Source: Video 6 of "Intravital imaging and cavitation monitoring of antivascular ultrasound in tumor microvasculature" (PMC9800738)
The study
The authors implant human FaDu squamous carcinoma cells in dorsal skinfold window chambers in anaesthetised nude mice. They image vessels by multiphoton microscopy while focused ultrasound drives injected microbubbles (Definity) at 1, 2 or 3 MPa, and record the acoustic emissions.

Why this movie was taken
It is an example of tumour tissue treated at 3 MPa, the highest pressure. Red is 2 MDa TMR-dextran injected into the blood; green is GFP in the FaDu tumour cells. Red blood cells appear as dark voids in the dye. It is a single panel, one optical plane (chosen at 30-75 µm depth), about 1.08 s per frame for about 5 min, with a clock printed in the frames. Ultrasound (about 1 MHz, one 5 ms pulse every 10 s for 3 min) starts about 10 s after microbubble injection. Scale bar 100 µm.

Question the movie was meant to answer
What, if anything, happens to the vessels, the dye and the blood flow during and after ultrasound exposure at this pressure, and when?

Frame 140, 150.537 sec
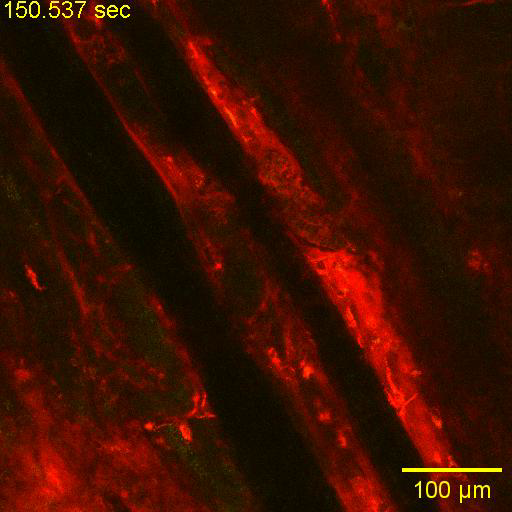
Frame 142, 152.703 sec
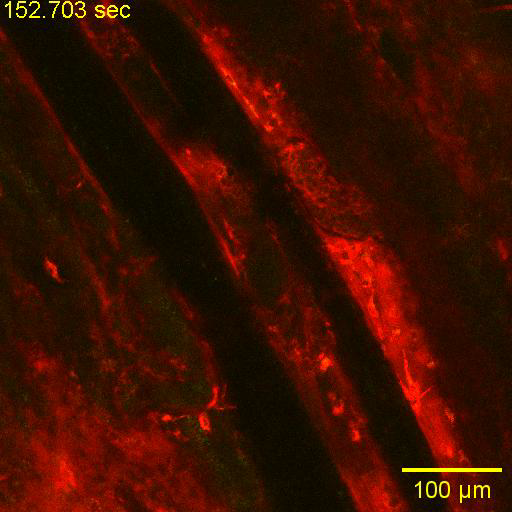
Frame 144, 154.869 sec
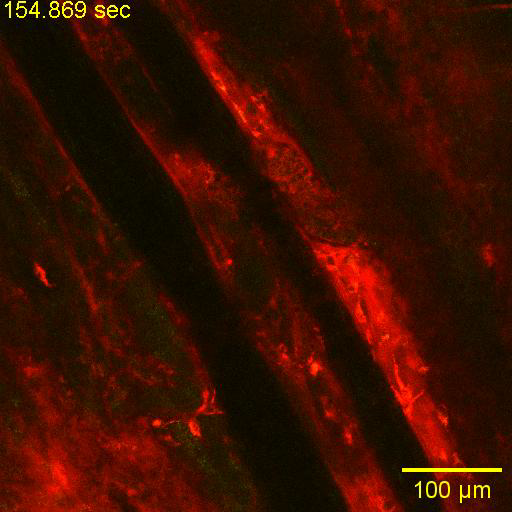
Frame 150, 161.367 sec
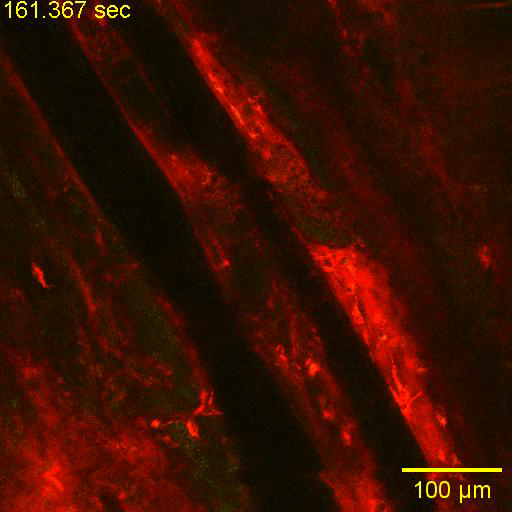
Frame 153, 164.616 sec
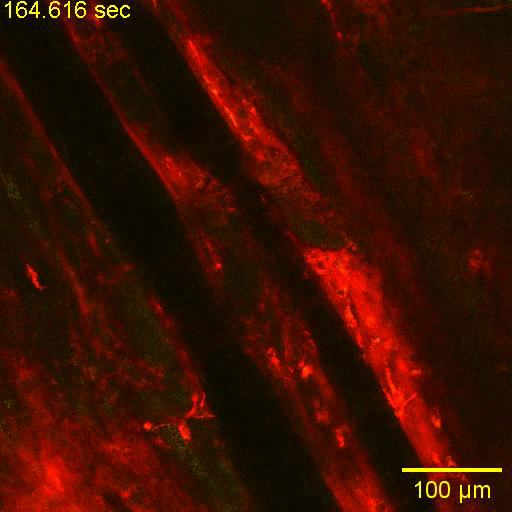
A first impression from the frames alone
Successive jolts ten seconds apart move tissue in opposite directions and relax over seconds, as a muscle twitch might. Seen: near 152.4 s the field moves by about 20 µm or more, and near 162.4 s by a similar amount in the opposite direction; both recoil over seconds. Established: the pulse lasts 5 ms and the transducer geometry should be fixed, so simple radiation force should push the same way each time. The smooth, straight, parallel, dye-excluding dark bands look like skeletal muscle fibres, which are present in dorsal skinfold tissue. Inference: pulses, with or without bubbles, may excite muscle or its nerve. Contraction could also squeeze or shear vessels and so contribute to stasis.

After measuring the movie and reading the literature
Ultrasound pulses jolt tissue opposite ways
In one movie, two of 18 ultrasound pulses, ten seconds apart, shoved the same patch of mouse tissue about 20 micrometres in opposite directions, followed by partial recoil over seconds; the paper already describes such motion, and the muscle-twitch idea was not testable here and fits poorly.

What could not be tested comes first. No file shows pulses without microbubbles, the sound record for this mouse, or muscle activity, so the cause of the jolts is inferred. Three sibling movies were not opened.

The jolts are real. At 152.4 s the whole field lurches about 22 µm right and slightly up, and at 162.4 s about 17 µm the opposite way, from a baseline still to 0.5 µm. Each recoils over about three seconds to an offset of 6-7 µm, and the second offset cancels the first.

Of 18 pulses, 6 give a sharp jump of at least 3 µm, and 5 of those 6 share one direction; only 162 s reverses. At 3 of 18 pulses tissue moves less than 1 µm, and at 6 of 6 nominal times after sonication it is quiet. Movements under about 3.5 µm, including a leftward one at 182 s, are not secure against slow drift.

The scan draws the picture line by line, so onset can be timed. In the 2 jolts timed cleanly, tissue steps a few micrometres within 10-20 ms, then seems to keep moving for tenths of a second. Row and time are partly mixed, and in one set of rows of the first jolt the displacement holds rather than grows.

Simple sound pressure should neither reverse nor skip pulses. An occasional cavitation or vessel-disruption event near the plane, its position setting the direction, fits better. Secure jolts recur in 2 of 4 sibling movies opened; the single 1 MPa movie shows none. A well-tracked reversal between consecutive pulses was found in none of the four.

A twitch of the visible bands fits poorly: in both jolts motion is 4-6 times greater across the bands than along them, it starts with the pulse, and the offset lasts ten seconds. That the bands are muscle rests on their look. A reflex contraction outside the field could supply the slow phase. A 40 ms near-plateau in the first jolt resembles the late rat skin-muscle reflex, but the second jolt lacks it, and at 83 s the first step points elsewhere. It remains a weak lead.

The source paper already reports substantial, diffuse tissue motion that does not fully relax for a number of frames, sometimes from events outside the plane. All six figures were viewed; none shows its direction or time course. What is left as new is one reversal and a time course in two jolts: a modest addition to a reported effect.

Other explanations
1) Direct twitch of the visible bands (about 5%). For: bands look like muscle fibres (appearance only); recoil. Against: motion 4-6 times larger across the bands than along (2 of 2 jolts); first movement within 10-20 ms; 3 of 18 pulses do almost nothing; offset of about 7 µm for 10 s; mouse twitches last tens of ms (established knowledge). Straight features can bias tracking across the bands, though the textured tissue limits this.
2) Reflex or out-of-field contraction supplying the slow phase (about 18%). For: about 40 ms near-plateau then ramp in A (1 of 2); same-row growth at 63 s (2.8 to 5.5 px), 112 s (3.5 to 5.0) and slow growth in S2 at 171 s; late rat skin-muscle reflex window 45.5-95.5 ms; withdrawal to focused ultrasound at MPa pressures. Against: B lacks the plateau; at 83 s the first step is in another direction from the later motion; isoflurane; no EMG.
3) Radiation force alone (<3%): reversal, near-silent pulses and later growth speak against it; it may add to the first step.
4) Stage, breathing or animal movement unrelated to ultrasound (about 3%): pulse locking and quiet baseline speak against it.
5) Movement of coverslip, gel or water pocket (about 6%): not excluded; non-rigidity only partly argues against it.
6) Registration or display artefact (<1%): visible by eye; test shift passed.

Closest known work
Nearest: PMC9800738 (source, opened): same pulse-related bulk motion and incomplete relaxation. Left as new: the reversal in one pair of pulses and the line-by-line time course.
PMC10945333 (opened, keyword search only, no matches): high-speed microbubble imaging in chick membrane.
PMC10887035 (opened by keyword): multiphoton window chamber with ultrasound bubble clusters; returned passages concern clamping against breathing.
PMC10405856 (opened by keyword): antivascular ultrasound review; vasospasm suggested, no jolts in returned passages.
PMC10932961 (opened by keyword): withdrawal reactions in some rats to focused ultrasound on the paw (1.7 MPa at 0.25 MHz; 3.5-5 MPa at 0.5 or 1.63 MHz).
PMC6885787 (opened by keyword): rat cutaneus trunci reflex, early 3.5-25.5 and late 45.5-95.5 ms windows, electrical stimulation.
PMC9173751 (not opened, abstract only): focused ultrasound excites peripheral neurons partly through PIEZO2.

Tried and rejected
Alternation of direction from pulse to pulse: rejected, 5 of 6 jolts agree. A jolt at every pulse: rejected, 6 of 18. Simple release of a stuck offset: insufficient, B overshoots. Motion along the bands: rejected, mainly across. Common 40 ms delay: not supported, 1 of 2 clean onsets. Line timing of the 13 s event and of the early S2 jolts was unreliable. First tracking script failed on a library argument and was replaced. S3, S4 and S8 were left unopened because the call limit was reached.

